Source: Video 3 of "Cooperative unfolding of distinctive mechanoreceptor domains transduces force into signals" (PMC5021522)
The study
The authors use a biomembrane force probe to pull on GPIb of single human platelets through a ligand-coated bead, while imaging calcium inside the platelet.

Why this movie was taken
It illustrates the force-ramp mode, in which the platelet touches the bead and is then pulled back continuously, with no hold at constant force. Part I is an animation, not data: probe (upper panel), VWF-A1 and GPIbα molecules (middle), force against time (lower). Part II is a recording of two contact cycles. From left to right: a pipette holding a red blood cell, which acts as the force-sensing spring; a glass bead coated with VWF-A1 at its tip; a platelet held by the moving right pipette. Colour on the platelet is calcium from the dye Fura-2, low to high: blue, green, yellow, orange, red, laid over brightfield. For the similar Video 2, fluorescence was taken at 1 frame per second and interpolated. Ramp rate, A1 version (normal or mutant) and scale are not stated for this movie.

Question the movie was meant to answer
What happens between bead and platelet in each cycle, and does platelet calcium change, when and how much?

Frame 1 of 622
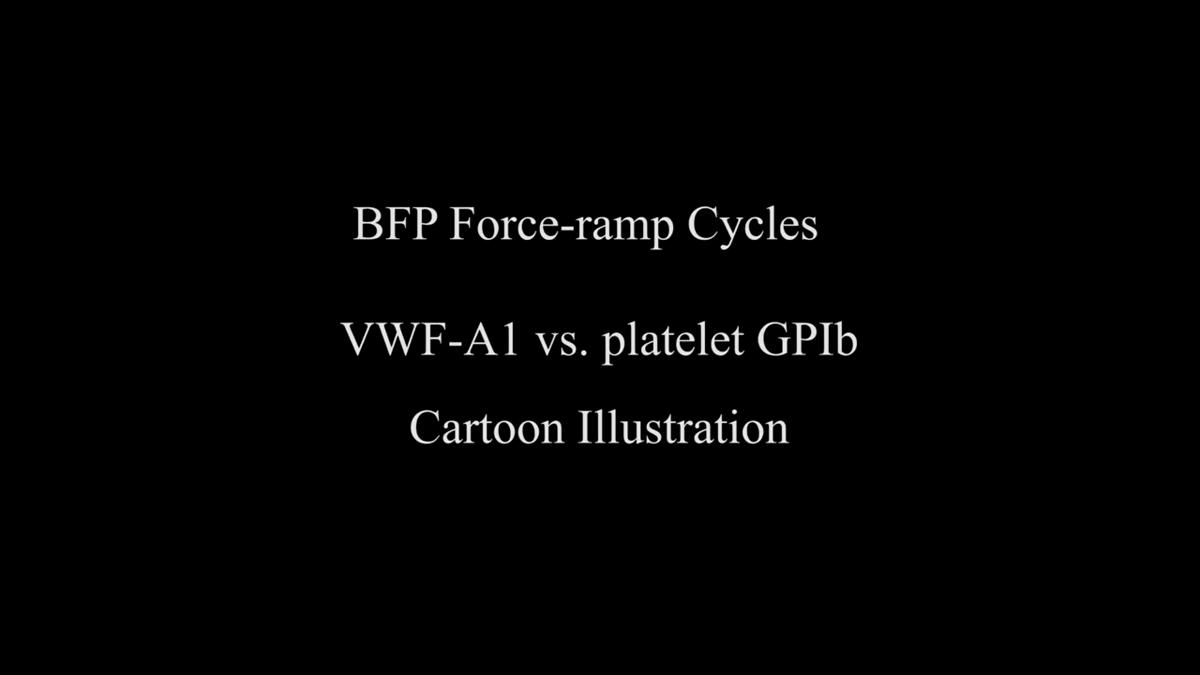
Platelets patrol the blood in a resting state and are caught at wounds when GPIb, through its GPIbα subunit, binds the A1 domain of von Willebrand factor (VWF) exposed on the damaged vessel wall. Flowing blood drags on the platelet, so this bond carries force from the moment it forms. Work on GPIb shows that the pull is also a signal: the receptor has a juxtamembrane mechanosensitive domain that can unfold under tension, and A1 binding under force can trigger release of calcium from internal stores, which helps activate integrins and make adhesion firm.

Here one human platelet faces a bead carrying A1, and a pipette-held red cell acts as the soft spring that reports force. The platelet will touch the bead and then be withdrawn steadily, so any bond is loaded with rising force until it breaks, without a sustained hold. Fura-2 will report whether that brief loading raises platelet calcium. If force duration matters, a ramp might signal weakly, but that is only an expectation.

No cell is visible yet: the title card announces a cartoon of A1 against platelet GPIb, so the coming section shows the authors' model, and the platelet's resting calcium remains unknown until the recording.

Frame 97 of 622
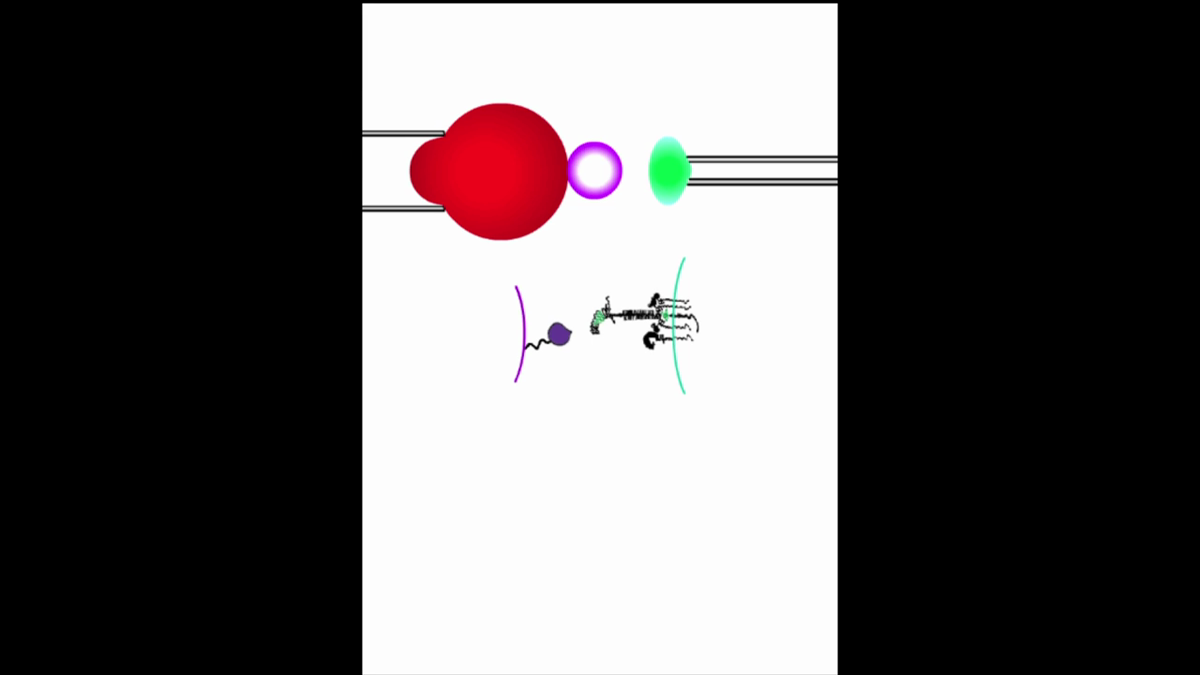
In the authors' model, the platelet starts unbound and carries no force: a gap separates it from the bead, and the A1 domain on its flexible tether has not reached GPIbα. The force panel is still empty.

The drawn receptor shows how a pull could travel into the cell. GPIbα holds its ligand-binding, leucine-rich-repeat domain far out on a long, sugar-coated stalk, which in flowing blood helps it catch VWF. At the stalk's base, next to the membrane, sits what is probably the mechanosensitive domain, still compact and flanked by what are likely GPIbβ and GPIX, with tails reaching the cytoplasm. Tension on A1 would therefore pass through both domains before reaching the membrane. Single-molecule work shows that each can unfold under force, with binding-domain unfolding prolonging the bond and juxtamembrane unfolding linked to calcium release.

This is still a drawing, so the cartoon platelet's shading says nothing about measured calcium.

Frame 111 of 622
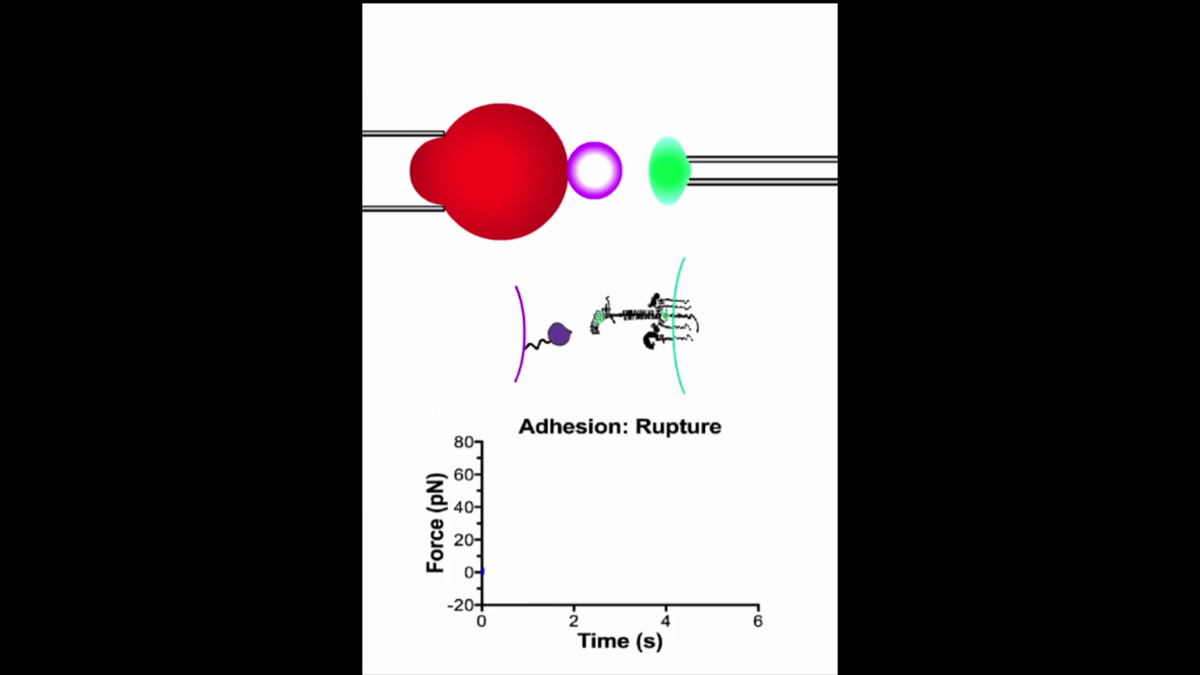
The modelled platelet is still unbound: A1 and GPIbα remain apart, both receptor domains are folded, and the newly started force trace sits at zero, so the red-cell spring is neither pushed nor pulled.

The panel's title, "Adhesion: Rupture", announces a cycle in which a bond will form and then be pulled until it breaks, although neither event has happened yet. By the usual convention for this probe, the negative part of the scale would register the platelet pressing on the bead, and the positive part tension through A1 and GPIbα. The axis reaches 80 pN, and single-molecule work has unfolded the GPIbα domains at forces in the range of a few to tens of piconewtons, so a ramp could pass through that range before rupture. With an axis of only 6 s, any such loading would be brief. Whether that is long enough to raise calcium must wait for the recording.

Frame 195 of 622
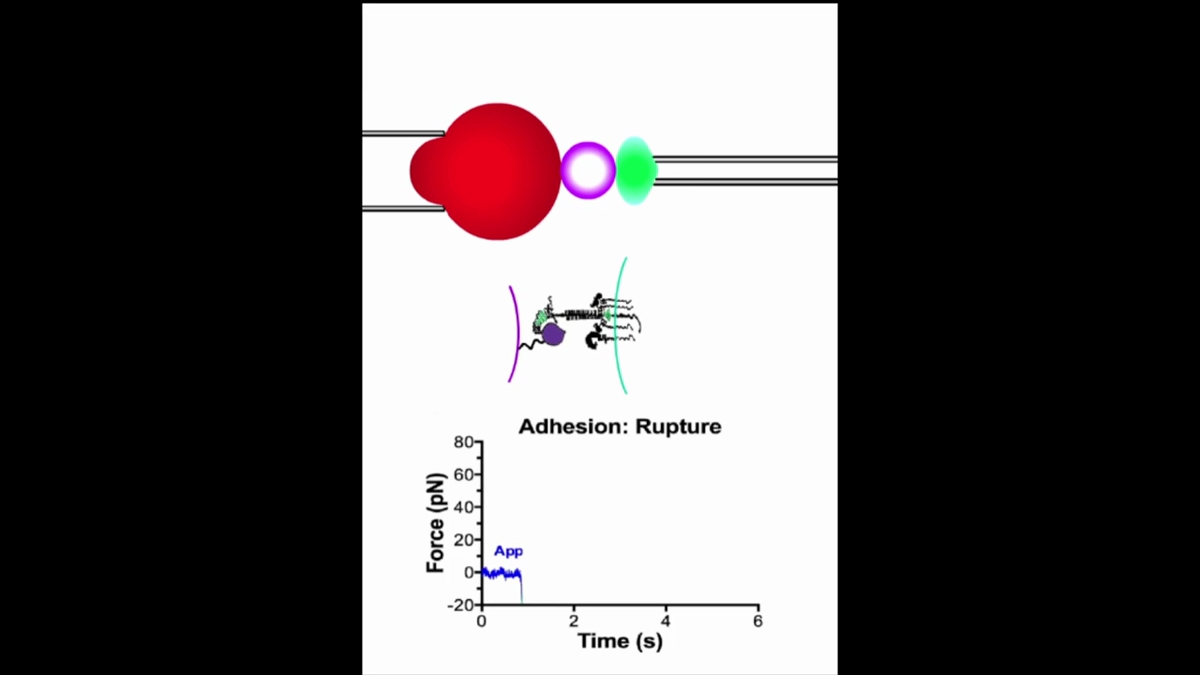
The modelled platelet is now pressed against the bead, which lets A1 dock on GPIbα. The platelet advances across the gap, touches, and then pushes the bead back into the red cell. After about 0.85 s of noise around zero, labelled "App" (presumably the start of "Approach"), force drops steeply to the −20 pN limit of the axis. This supports the earlier reading of negative force as compression.

As the surfaces close, A1 first meets the tip of the receptor and then settles into the curve of its leucine-rich-repeat domain, the concave face where crystal structures place A1. Pressing probably serves to bring the two molecules within reach; in the real assay binding is a matter of chance, and many touches form no bond.

Both GPIbα domains remain drawn folded, as expected, since compression does not stretch the receptor. In the model, therefore, A1 is engaged but the mechanical signal has not begun; that needs tension during withdrawal.

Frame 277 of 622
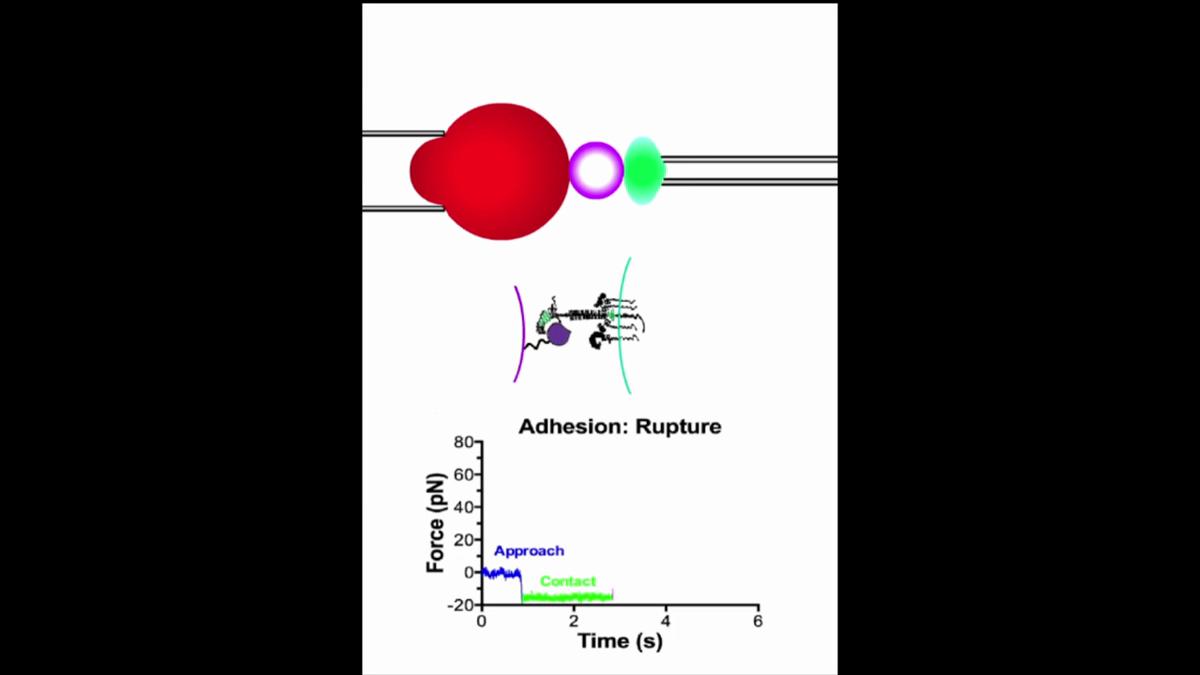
The modelled platelet holds still against the bead for about 2 s, giving A1 and GPIbα time to bind, and has just begun to withdraw. Compression settles near −15 pN through "Contact", from roughly 0.9 to 2.85 s, so the earlier dip to −20 pN was only the brief impact. A1 stays in the curve of the leucine-rich-repeat domain throughout, and both GPIbα domains remain folded. The steady push therefore works as a waiting period: it probably sets how many receptors get a chance to bind, without stretching any of them.

At the end the platelet pulls back, and the bead and the red cell's front follow it while the force trace just starts upward. Part of this following is the compressed red cell recoiling, so it does not by itself prove a bond. Adhesion will show only if force climbs above zero, when tension would pass through A1 and GPIbα.

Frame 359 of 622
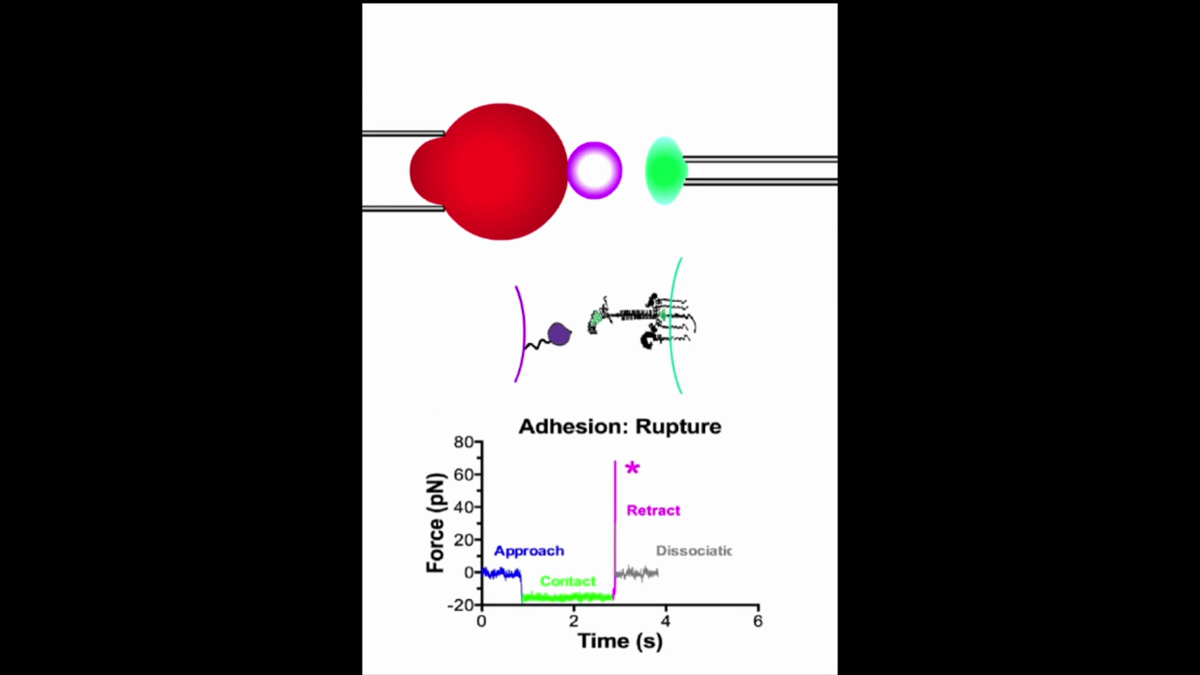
The modelled bond takes up tension and breaks almost at once, so GPIbα is pulled only for an instant. As the platelet withdraws, A1 stays docked and the red cell's front is drawn out with the bead. Force passes from about −15 pN through zero to nearly 70 pN, meeting the test for adhesion set earlier. A1 then slips out of the leucine-rich-repeat domain, the red cell recoils and force returns to zero at about 2.9 s; the asterisk presumably marks this rupture. The platelet keeps retreating with nothing attached ("Dissociation").

On this axis the rise takes less than about 0.1 s, consistent with the 1,000 pN/s ramp the group describes elsewhere (PMC5660210). Both GPIbα domains are still drawn folded, but that says little about the ramp: the authors' companion force-clamp animation keeps the same folded drawing through a hold of about 1.6 s at 25 pN. The idea is stated instead in their overview animation, which labels one engagement "No Unfolding" and follows it with modest β-type calcium, and gives unfolding of both domains and an α-type spike to the longer one. In real molecules unfolding is a matter of chance and also depends on loading rate. If the scheme holds, a ramp should send little calcium signal, which only the recording can test.

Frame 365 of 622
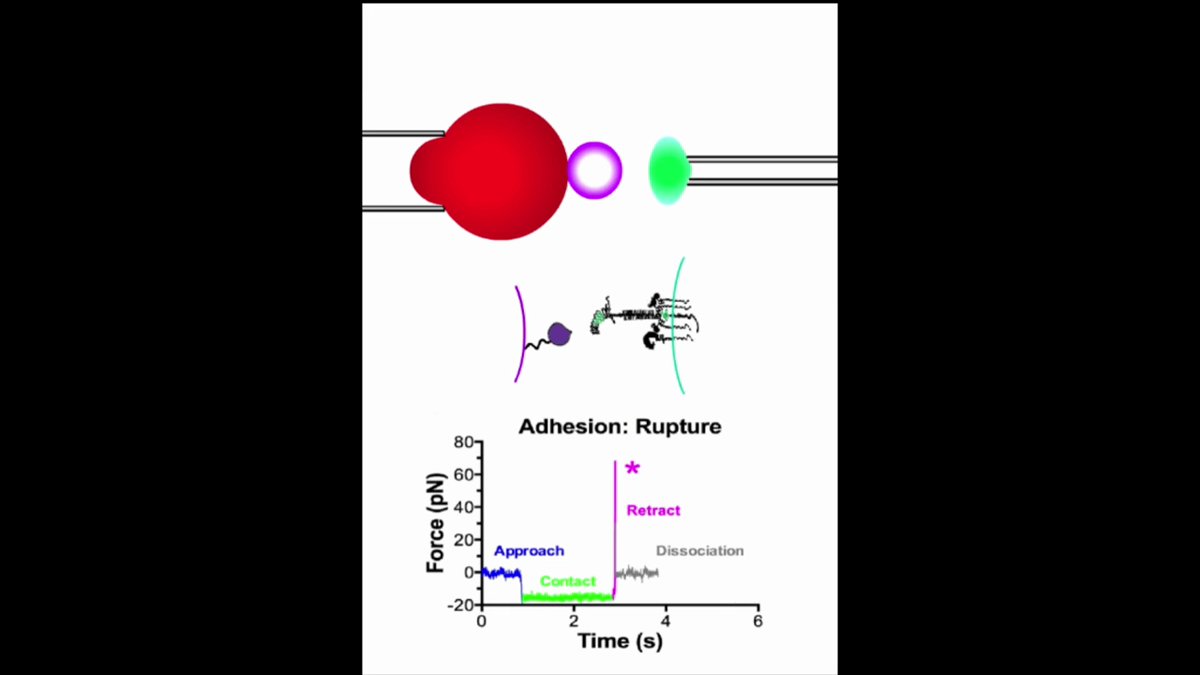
The modelled platelet is free again and simply backs a little further away, with nothing new happening to the receptor. The gap between A1 and GPIbα widens while the bead and red cell stay still, and the completed "Dissociation" trace stays around zero until it ends at about 3.8 s. Had a second bond survived the rupture, the retreating platelet would have drawn the bead with it and force would have climbed again, so the model shows a clean, complete release.

A1 and GPIbα both come away intact, and both GPIbα domains are still drawn folded, so the receptor ends the cycle looking as it began and presumably able to bind again. In the authors' scheme, the contact leaves no lasting mechanical change in the receptor. Whether it leaves a trace in platelet calcium is still untested, because no real cell has been shown.

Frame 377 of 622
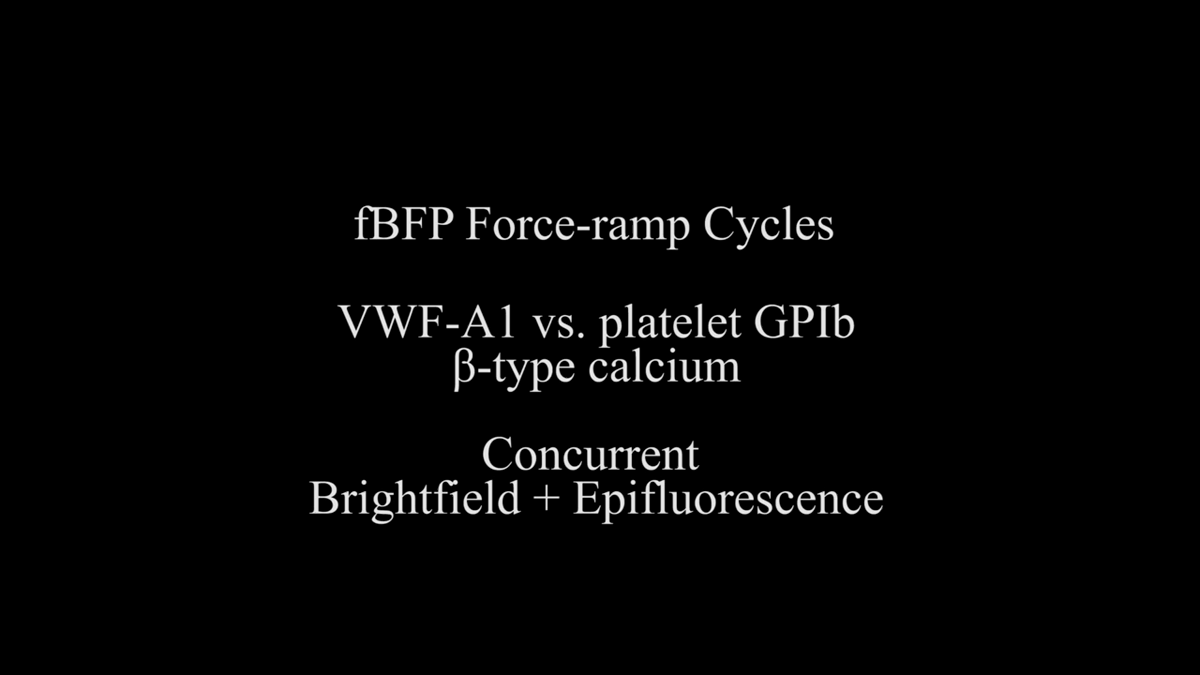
No platelet is shown yet, but the authors have already classed this one's response as "β-type calcium", so the ramp recording is offered as an example of the weaker kind of signal. As I recall the group's scheme, α-type means a delay, then a tall spike that decays quickly, probably a burst of release from internal stores; β-type means calcium that fluctuates near baseline or climbs slowly to an intermediate level and falls back. They linked α-type signals to unfolding of the juxtamembrane domain.

The label therefore fits the model, in which force peaks and vanishes with both GPIbα domains folded, but it is the authors' classification, not yet evidence from the cell. Brightfield and fluorescence are recorded together, so touch, pull and release can be matched to Fura-2. What to look for is a slow, modest drift across the cycles or no change at all; a sharp spike would contradict the label.

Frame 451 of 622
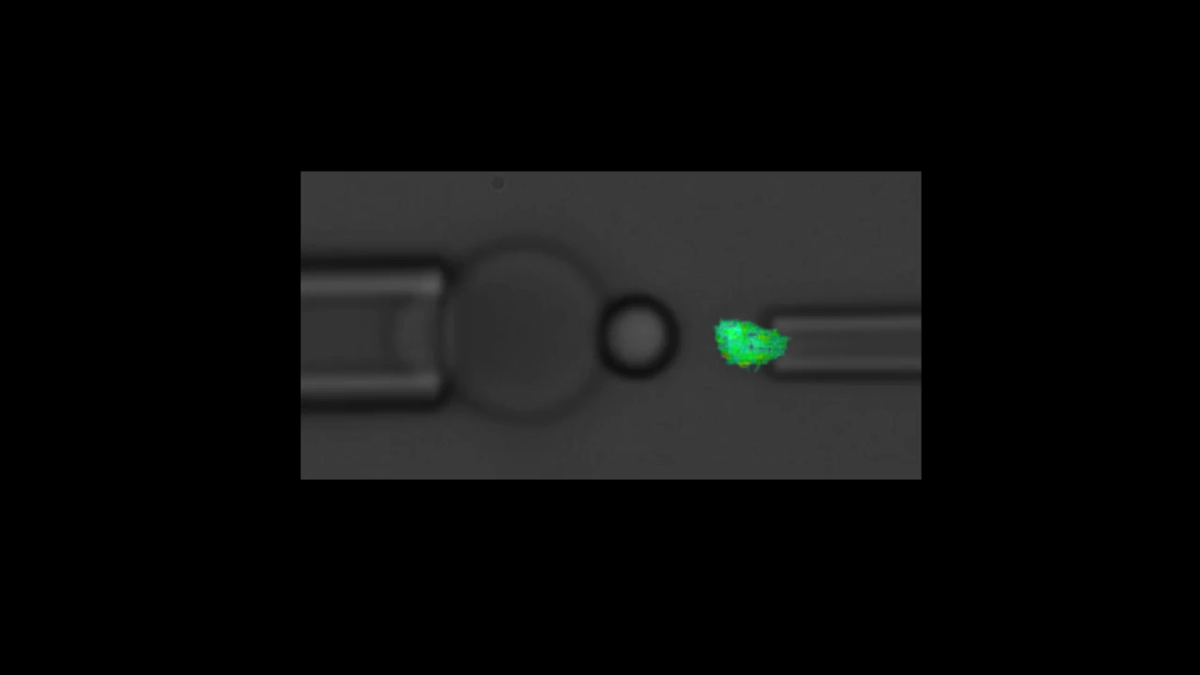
The real platelet appears for the first time, free of the bead, and its calcium sits in the lower part of the Fura-2 range, as expected of a cell that is not strongly activated. A clear gap separates it from A1, and the red cell is round with the bead at its tip, so the spring is relaxed and no bond is pulling on GPIb. Platelets generally hold resting calcium near 100 nM by pumping it out and back into internal stores.

A few small patches read higher, mostly along one edge, but where dye is thin the Fura-2 ratio is noisy, so they need not be local release. The part of the platelet at the pipette mouth tapers inward, drawn by suction; this handling could itself raise calcium slightly.

The recording opens here, before any touch it shows, so this level serves as the pre-contact reference for the clip. It is not proven to be a naive baseline: in this assay the same platelet is usually touched many times, and earlier cycles may have been cut.

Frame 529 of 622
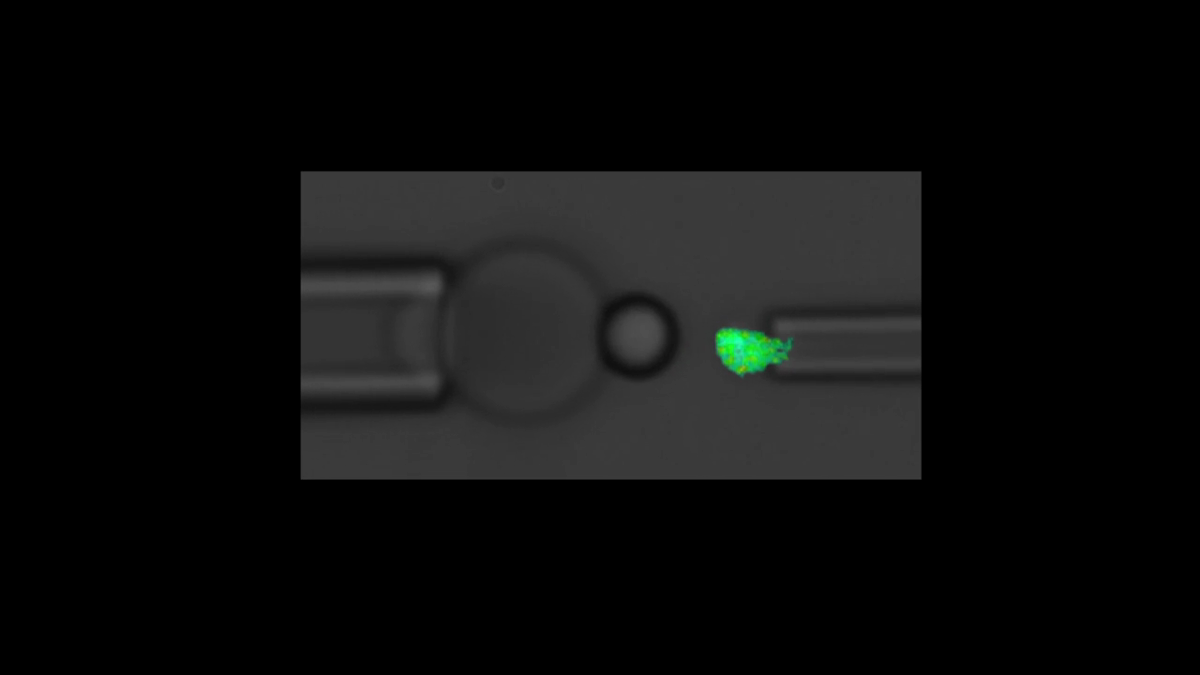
The platelet completes a full touch-and-release cycle, and its calcium stays low, with no spike during contact or just after release. It advances, presses A1 against its GPIb receptors and nudges the bead slightly back into the red cell, the compression phase of the model. It then withdraws and ends clear of the bead, which is back at its resting position.

Whether a bond formed is uncertain. I see no clear stretch of the red cell before separation, but a load of tens of piconewtons may move this spring by only a fraction of a micrometre, and rupture could be too quick to catch.

Scattered higher-calcium patches shift position, and the free cell may read slightly higher than before, but the difference is no larger than the flicker. This fits the weak β-type label without establishing it. The same calcium pattern is reused as the cell moves, so calcium is sampled more slowly than motion and a very brief rise could be missed; a slow response may also still follow.

